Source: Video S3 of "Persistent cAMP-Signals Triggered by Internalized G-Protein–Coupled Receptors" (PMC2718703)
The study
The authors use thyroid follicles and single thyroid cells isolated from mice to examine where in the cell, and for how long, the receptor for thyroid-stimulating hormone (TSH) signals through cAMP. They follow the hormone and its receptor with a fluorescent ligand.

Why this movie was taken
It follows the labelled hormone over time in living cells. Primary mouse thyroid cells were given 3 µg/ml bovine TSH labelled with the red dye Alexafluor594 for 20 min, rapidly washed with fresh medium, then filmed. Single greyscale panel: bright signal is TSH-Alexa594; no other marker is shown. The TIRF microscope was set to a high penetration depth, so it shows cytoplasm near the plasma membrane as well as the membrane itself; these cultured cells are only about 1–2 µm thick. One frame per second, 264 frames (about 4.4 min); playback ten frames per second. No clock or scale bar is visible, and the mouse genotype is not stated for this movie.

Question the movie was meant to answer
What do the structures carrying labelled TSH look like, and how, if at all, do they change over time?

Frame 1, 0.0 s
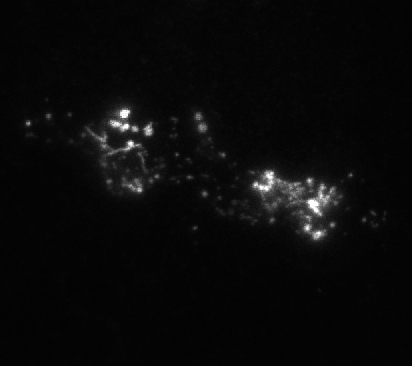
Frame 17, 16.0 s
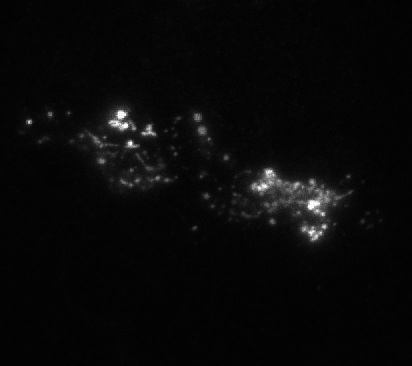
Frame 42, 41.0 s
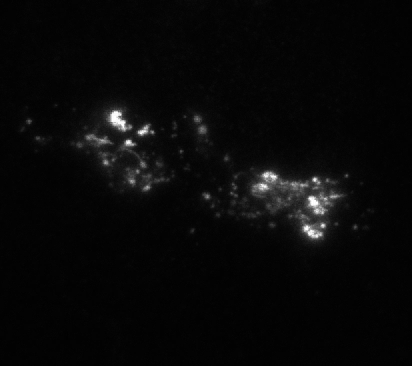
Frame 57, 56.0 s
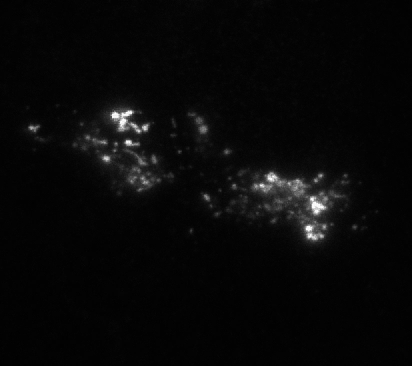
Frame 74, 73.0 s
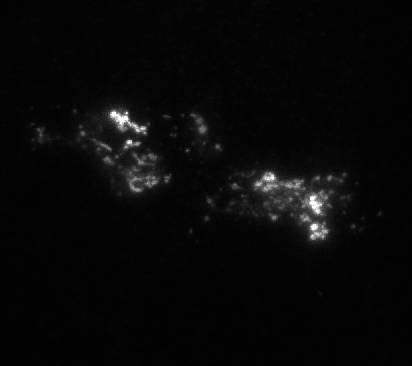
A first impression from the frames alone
Hormone fills thin tubules, which may mean it is still bound to receptor. Thin tubules are clearly labelled throughout, for example at 0, 88–124, 162–176 and 202 s. In sorting endosomes of other cells, narrow tubules enclose little volume for their membrane area, so freed soluble ligand tends to stay in the round part while membrane-bound cargo enters tubules. Strong TSH label in tubules is therefore what receptor-bound hormone would give, and it would make the tubules candidate sites for continued signalling. The frames show hormone only. Binding is inferred, and some other membrane attachment of hormone or dye could do the same.

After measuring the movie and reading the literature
Hormone-filled tubules are real; binding remains unproven
Labelled thyroid-stimulating hormone runs along thin moving tubules in both cell groups of this movie, but brightness alone cannot say whether it is still attached to its receptor, and the same laboratory has already published the hormone with its receptor in such tubules.

This movie cannot test whether hormone in the tubules is still bound to receptor. That needs a fluid marker, a receptor signal or measured tubule radii, and none is present.

What is seen is secure. After 20 minutes of labelled TSH, the hormone lies in round endosomes and also in thin tubules that bend, extend and shift over seconds. They appear in 2 of 2 cell groups: in all 8 enlarged frames of the first, and from about frame 123 in the second. They are about as narrow as the smallest spots, so their true diameter is unresolved. Frame repeats and jumps are absent and few pixels saturate. Labelling is uneven, and the bottom tubule is dim. An automated count of long ridges did not exceed random spots in number, only in total length.

The first reader reasoned that a narrow tubule holds little fluid, so bright tubules suggest membrane-bound hormone. I tried that test and it does not discriminate. Pooled bodies equal a median 1.7 um of tubule. In the one organelle where bulb and tubule are clearly joined, the bulb equals a median 4.6 um over 20 of 20 frames. For a 0.20-um body this fits a lumen-filled tubule of 48 nm radius or a labelled membrane of 17 nm; for 0.29 um, 84 or 37 nm. Free hormone is not excluded.

The conclusion may still be right on other evidence. The source paper shows TSH and tagged receptor together at 40 min in HEK293 cells, TSH acting at pH 5 and receptor-dependent binding of the label. The same laboratory later showed TSH with tagged receptor in tubules of the trans-Golgi network, and an active-Gs nanobody on TSH-containing tubulovesicular structures. Against a simple all-bound picture, immunogold lies largely inside endosomes and dense vesicles, and in HeLa cells EGF stays out of tubules. I put mainly receptor-associated hormone at about 65% and free luminal hormone at 25%.

Repeats are thin: clear tubules in 1 of 4 other movies, S6, where 2 measured tubules showed no enrichment of the cyclase probe. The untreated control S8 shows mainly spots. Static lines in S7 and S9 match what Fig 13 marks as plasma-membrane hormone.

The tubules are in the source paper, Fig 9 being this field, and tubules as receptor-carrying signalling sites are published. Only the brightness argument is extra, and it is untestable here. Low interest.

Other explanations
1. Freed hormone filling tubule lumens: about 25%. For: fits brightness and width; immunogold in the lumen of endosomes and dense, probably degradative, vesicles at 30 min, though inner vesicles with bound receptor would look alike. Against: checks. 2. Hormone, fragment or dye on another membrane component: about 7%. For: not excluded by S3. Against: no binding to control HEK293 cells and competition, but these test entry, not later state. 3. Linear artefact (aligned spots, membrane folds): about 3%. For: blocked-uptake movies do contain bright plasma-membrane lines, the bottom line follows the group's lower margin, and ridge-piece number did not beat random spots. Against: tubules bend, extend and shift; Fig 9 marks one extending. Separate claim, tubules as signalling sites: untested in S3. In S6, 2 tubules had green/red (cyclase probe/TSH) 0.11-0.40, the better isolated one 0.11-0.17, against a spot median 0.26-0.39: no enrichment, which goes mildly against it; rising green haze and possible delay between channels make this weak.

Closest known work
Nearest: PMC5585343 (opened). Same laboratory and cell type: fluorescent TSH with TSHR-YFP in vesicles and tubules of the TGN, same compartment for at least 30 min, and the active-Gs nanobody Nb37 recruited to TSH-containing tubulovesicular structures. It did two of the checks the first reader proposed (tagged receptor, Gs nanobody). What is left as new: only a fluid-marker comparison of tubule and body signal, which I did not see in the passages read and which this movie cannot supply. PMC2718703 (source, opened): same tubules, same claim that hormone and receptor stay together. PMC3091875 (opened): in HeLa, transferrin enters endosomal tubules while EGF stays in the round part; supports cargo sorting into tubules, but since EGF generally stays receptor-bound in endosomes (established knowledge), bound ligand need not enter tubules. PMC8203412 (abstract only): tubules formed from macropinocytic cups, a lead not opened.

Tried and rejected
Pooled body-to-tubule ratio: fits both states. Joined bulb-and-tubule ratio, 1 organelle, 20 frames: fits both; bulb not perfectly round, so its size is uncertain. First version at 0.08 um per px corrected to about 0.167. Width test: predicted FWHM for tubule radii of 30-150 nm spans 0.43-0.50 um, less than the measured spread. Kymograph: the bottom tubule lengthens and dims, but stretching, cargo loss or TIRF depth could each do that. Ridge count against random spots: length higher, piece number lower. S6 green/red: 2 tubules, no enrichment, inconclusive.

